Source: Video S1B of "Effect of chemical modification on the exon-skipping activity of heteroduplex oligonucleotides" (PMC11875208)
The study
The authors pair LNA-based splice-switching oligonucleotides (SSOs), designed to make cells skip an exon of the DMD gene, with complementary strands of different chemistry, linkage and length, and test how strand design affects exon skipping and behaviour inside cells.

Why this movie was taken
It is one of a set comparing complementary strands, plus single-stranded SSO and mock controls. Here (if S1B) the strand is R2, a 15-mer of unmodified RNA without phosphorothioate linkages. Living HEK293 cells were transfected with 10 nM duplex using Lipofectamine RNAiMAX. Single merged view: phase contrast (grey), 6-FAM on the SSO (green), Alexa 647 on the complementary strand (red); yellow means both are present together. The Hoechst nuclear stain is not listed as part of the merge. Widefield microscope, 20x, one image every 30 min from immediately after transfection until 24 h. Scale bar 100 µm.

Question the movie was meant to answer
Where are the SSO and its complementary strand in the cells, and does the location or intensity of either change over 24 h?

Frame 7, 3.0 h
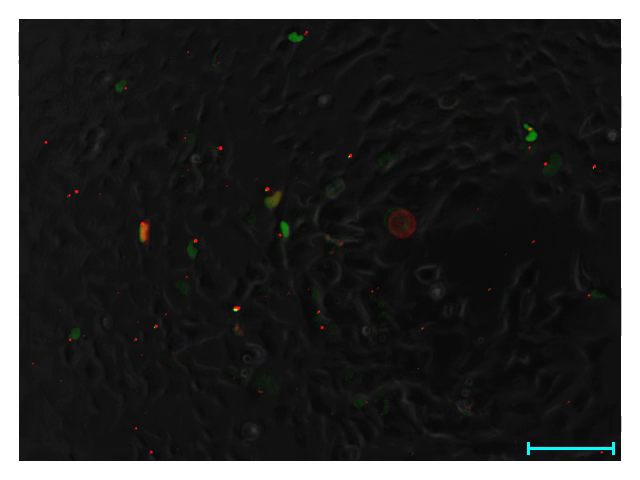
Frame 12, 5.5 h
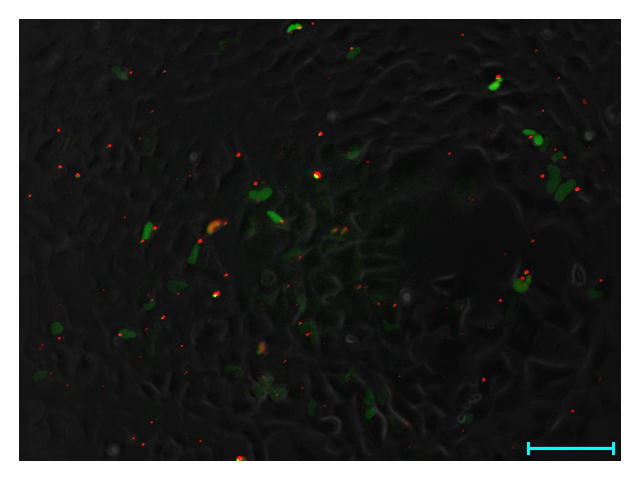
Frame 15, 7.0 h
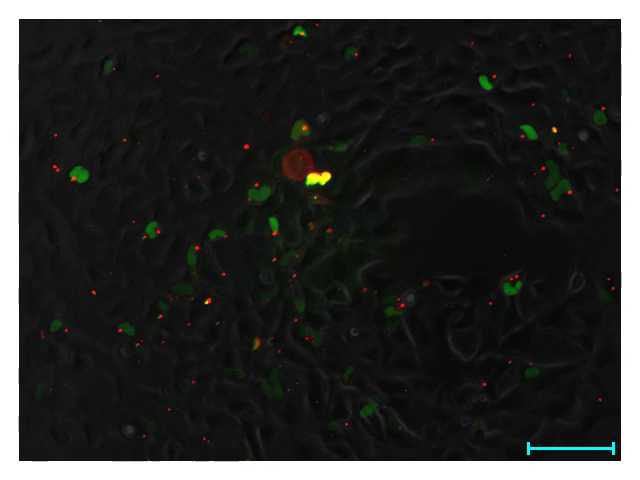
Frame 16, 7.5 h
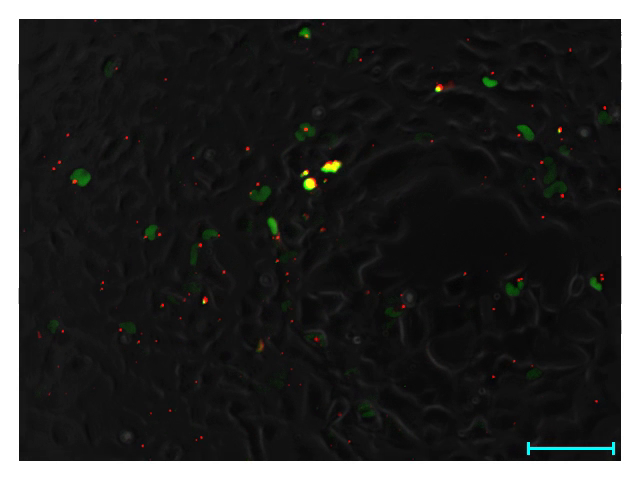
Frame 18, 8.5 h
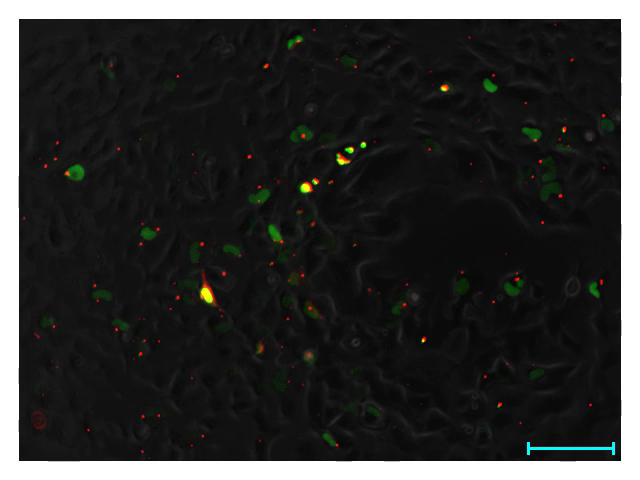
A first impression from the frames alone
All four massive releases come from long-waiting double-labelled particles that seem to empty completely, unlike the persisting Alexa 647 puncta beside small releases. Each very bright filled body replaces a compact particle that kept strong signal from both labels for hours at nearly the same place: about 4.0 to 6.0 h, 3.0 to 8.0 h, 7.5 to 13.5 h and 15.0 to 21.5 h. Small releases usually sit beside an Alexa 647-dominated punctum that survives. The movie therefore hints at two modes: abrupt emptying of a large lipoplex after a lag of hours, and a partial leak from smaller endosomal cargo. The 6-FAM content of a particle might predict its later dose. A large lipoplex may resist acidification or wait at the cell surface before fusing; that mechanism is a guess. The rule is not absolute, because a double-labelled particle at lower left appears to stay compact from about 9 h to 24 h.

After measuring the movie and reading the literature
Bright particles precede floods; complete emptying is unproven
Each of the four most strongly flooded cells (4 of 4) carried an unusually bright particle beforehand, but glare hides what happens to it, and in the one case that clears well a bright spot remains in its place, so complete emptying is not shown.

What cannot be tested comes first. The frames are clipped 8-bit merges taken every 30 minutes, without a membrane-damage marker. They cannot show how much a particle lost, how it opened or why it waited.

The first reader proposed two kinds of opening: large yellow particles that wait and then empty completely, and red ones that leak and survive. The first half of the observation is real. In 4 of 4 strongly flooded cells, one compact particle had been tracked for 2 to 6 hours where the flood appeared. A fifth case at the bottom edge is weaker. These four particles were brighter than those beside eleven smaller floods (red 5692-9268 versus 1468-4136, p=0.0015).

Complete emptying is not shown. All four floods are clipped in red. In one, at 21.5 h, the flood fades and leaves a compact red spot at the particle's former place (peak 180 before, 227 falling to 183 after). A second, at 8.0 h, is suggestive, but a new particle may have arrived. The other two cannot be judged. In mmc5 a compact spot stays visible after 4 of 4 floods viewed; two in mmc4 were unclear.

Nor are yellow and red particles shown to be separate classes. Particles beside small floods also carry green (p=0.18, small sample), and on this display brightness itself brings more yellow and clipping.

Several results also limit my own reading of one process graded by size. Within the eleven smaller floods there is no relation between particle and flood (rho -0.01). In the other movies the automatic relation is weak, reaching p=0.018 only for green in mmc5. One particle as bright as any that opened stayed compact from 9 to 24 h, and two others persisted 8.5 and 11.5 h. Flooded cells are several-fold brighter than the visible particle, so gain and loss do not balance; quenching in the packed particle is a likely reason (inference). I hold the graded reading at about 65%.

The source text, Figures 3 and 4 and the supplement legends describe red granules and nuclear fading, with no particle-to-cell link. I did not view the images of Figures S2 and S3. Elsewhere, larger lipoplexes are known to give larger releases, varying over more than tenfold (PMC9968291), and heteroduplex release from single vesicles has been filmed every 30 s (PMC7933600). What is left is four cells in one movie that fit known behaviour. One flooded cell of four later breaks into bright balls, which may be toxicity but is a single case.

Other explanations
(a) Two modes, with large lipoplexes releasing by a different route or emptying almost fully after a lag: about 15%. For: no separate particle visible at the first flooded frame; no graded relation among small events. Against: saturation hides the particle in 4 of 4; clear remnant in 1 of 4; spots persist in mmc5. Lag against small particles was not tested.
(b) Cell death or membrane failure as the general cause of flooding: about 8%. For: the first flooded body breaks into bright balls (1 of 4). Against: 3 of 4 remain single bodies to 24 h. Death as a consequence in the first case is plausible; no death marker.
(c) Chance proximity: about 2%. Against: a tracked particle at the site in 4 of 4.
(d) Drift, focus or splicing: about 2%. Against: frame differences are smooth, no repeated frames. A green/red offset of a few pixels gives the split-coloured look.
(e) Other or mixed: about 8%. Dequenching rather than dose may raise body brightness in any of these and is not excluded.

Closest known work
Nearest: PMC9968291 (opened): lipoplexed Alexa 647-siRNA is released in discrete events; formulations with larger lipoplexes gave larger releases; single events varied over more than tenfold, attributed to lipoplex size; release size was relatively independent of time since addition. Same: discrete floods, size dependence. Differs: siRNA, HeLa, quantified cytosol, nucleus excluded at low dose. 
PMC7933600 (opened): DNA/RNA heteroduplex with RNAiMAX, two labels, 30-s imaging; both strands leave one vesicle and enter the nucleus; second release from a vesicle seldom seen. Differs: no particle-size-versus-dose claim in passages read. 
PMC4482072 (opened): burst siRNA releases; link between a large lipoplex and a release 'could not be confirmed nor ruled out'. 
PMC12217163 (not opened, abstract only): only a small fraction of RNA leaves damaged endosomes (LNPs). 
Left as new: only a small instance in SSO heteroduplex lipoplexes (4 cells, one movie); no new principle.

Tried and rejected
Automatic event list: R2 rho 0.47 (n=27, p=0.013), other movies weaker; nearest-punctum matching errs in crowded fields and moving cells create false events, so it is reported but not used as proof. Post-release G/R of puncta is contaminated by the bright nucleus. Saturation counts in a check were dominated by the image border and overlay. The edge event was left out of statistics (clipped by the frame). Lag of large versus small particles was not tested.

